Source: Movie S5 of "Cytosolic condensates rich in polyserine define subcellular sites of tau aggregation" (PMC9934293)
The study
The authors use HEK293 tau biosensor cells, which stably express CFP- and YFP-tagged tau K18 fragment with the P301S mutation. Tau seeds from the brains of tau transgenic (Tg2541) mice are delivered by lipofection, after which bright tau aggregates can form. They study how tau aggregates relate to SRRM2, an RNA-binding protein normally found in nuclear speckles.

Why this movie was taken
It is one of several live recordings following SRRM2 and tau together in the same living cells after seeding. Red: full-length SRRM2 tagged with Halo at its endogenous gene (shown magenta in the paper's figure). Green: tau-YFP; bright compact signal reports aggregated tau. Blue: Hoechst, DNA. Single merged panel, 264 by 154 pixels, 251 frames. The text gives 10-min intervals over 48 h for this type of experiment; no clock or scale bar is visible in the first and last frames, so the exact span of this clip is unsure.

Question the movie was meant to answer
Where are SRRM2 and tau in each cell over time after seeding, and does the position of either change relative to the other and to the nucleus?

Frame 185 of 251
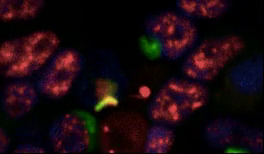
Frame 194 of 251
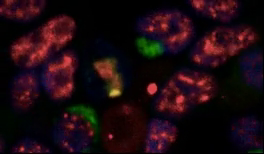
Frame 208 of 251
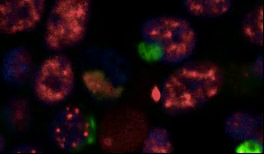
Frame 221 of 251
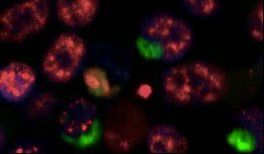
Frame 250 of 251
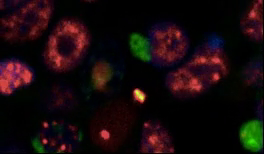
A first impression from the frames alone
An existing cytoplasmic SRRM2 body gains tau, the reverse order to the central cell. Frames show this body from the first mitosis without visible tau for well over 100 frames. Tau then starts at one edge at about 233-235 and becomes a bright central band by 242, while SRRM2 changes little. Tau in related biosensor cells is reported to grow preferentially with SRRM2 assemblies (PMC12934672), so association is not new. The striking points are the long lag, the start at one edge and the fast filling, which resemble rare nucleation followed by templated growth. Rotation of a tau face into view is a rival.

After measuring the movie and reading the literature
Tau fills a long-lived mitotic SRRM2 droplet
One droplet of the nuclear protein SRRM2, left in the cytoplasm after cell division, stayed free of visible tau for about 150 frames and then gained tau from one side within about ten frames, a route the paper itself already reports and counts.

What cannot be tested comes first. The file has one plane, no seed label, no FRET, no clock and no unseeded control, so the cause of the tau arrival is untested. The shape-change lead was tested in S4 and came out against (0 of 2 bodies).

When a cell divides, its nuclear speckles disperse and SRRM2 gathers in round cytoplasmic granules. One such granule appears in a metaphase cell at about frame 82, grows among smaller granules, and persists. The first reader saw it acquire tau near the end. That is right, for one body.

After removing the fixed red contribution to green, mean tau signal in the body is near zero up to frame 232 (1.5±2.6 in frames 225-232), 15 in 233-235 and 59 in 242-251. Tau begins off the long axis and then covers about half the body. Other red objects in those frames do not change. The lag is about 150 frames, or about 25 h if frames are 10 min apart. A hidden tau face turning into view is unlikely, because the long axis swung widely beforehand without green and tau persisted afterwards. A single plane cannot exclude it. Constancy of SRRM2 cannot be judged because red may be display-limited.

Tau arises at or beside an existing red body in 4 of 5 movies opened. In S4, 2 of 2 bodies from one mitosis persist without visible tau and then gain it. In S3, S6 and S12 tau is seen beside the body first and grows outward. That favours docking or nearby growth as a possible first step, although here no other tau lay within 27 px in sampled frames 200-232.

The source paper reports this route. It assigns 25.5% of 51 SRRM2-positive aggregates to mitotic granules. Fig. 4C pictures two bodies from one mitosis gaining tau many hours apart. Fig. 5D pictures a focus that stays tau-free for hours and then becomes a compact tau-filled spot. Movie S5 is used in Fig. 4D for the neighbouring collapsing cell only. The 'reverse order' is the paper's own contrast between two routes.

Rare nucleation with templated growth is compatible but not shown. A later paper reports labelled seeds lodging in such granules before local tau growth (PMC12926022), so the lag may be a wait for a seed or for its growth to visibility.

What is left is one unmentioned example, and a loss of roundness from about frame 193 that did not repeat. The finding is ordinary for this system.

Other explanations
1. A tau face already present turns or refocuses into view (about 0.08). Against: before onset the long axis took many in-plane directions (-25, 22, -50, 13, 58, -75, 85 degrees, frames 192-230) with no pixel fraction above 0.01; afterwards signal persists through further turns. For: one plane; in-plane angle does not exclude a steady out-of-plane face.
2. A small preformed tau aggregate docks on the body (about 0.25, as a sub-mechanism of the preferred view). For: one-sided start; S3, S6 and S12. Against: no green object is visible approaching; the nearest other tau was 27-35 px away in sampled frames 200-232. Contact with the neighbouring cell's tau at about 152 preceded onset by some 80 frames.
3. Bleed-through or display scaling (about 0.02). Against: fixed G/R before onset; other red objects do not change.
4. Overlap with another cell's aggregate (about 0.03). Against: green stays within the moving outline for 18 frames.
5. The body changes material state first (about 0.1). For: elongation from 193. Against: 0 of 2 bodies in S4 by eccentricity; squeezing between cells also explains it.

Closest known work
Nearest: PMC9934293 (source; opened, passages and Figs 4, 5, S3). Same assay and protein; tau starts at existing MIGs hours after mitosis, with incidence counted. What is left as new: one unmentioned example, and a loss of roundness that did not repeat.
PMC12926022 (opened, passages): labelled seeds localise in SRRM2 and PNN MIGs/CSs, then tau grows locally; tau starts within G3BP1-polyserine stress granules. Gives the likely mechanism.
PMC12934672 (opened, passages; cited by first reader): nuclear tau by secondary seeding at nuclear speckles; cites the source for cytoplasmic assemblies.
PMC13524881 (opened, passages): oxidation drives nuclear speckle proteins to cytoplasmic tau aggregates; opposite order.
PMC12060974 (not opened; search abstract only): tau condensate interface promotes fibril nucleation in vitro; a lead, not evidence.

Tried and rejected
Bleed-through and channel-wide green change: rejected. Rotation: judged unlikely, not excluded. Shape loss as a general precursor: came out against; in S4 the left body shows a small tail by eye at file frames 337-361 but eccentricity stays 0.50-0.62 until tau arrives, and the right body does not elongate. Confinement of tau as something new: rejected, since S3 and S4 grow outward and Fig. 5D already pictures a compact focus. Rate of tau gain per body: a check gives no clean denominator because tracks break and include nuclear fragments; 4 of 41 tracks reach E>40 and were not checked individually. A check's backward track jumped objects before about frame 156 and was replaced by; a check lost the S4 bodies and was replaced by a check. SRRM2 intensity not judged.

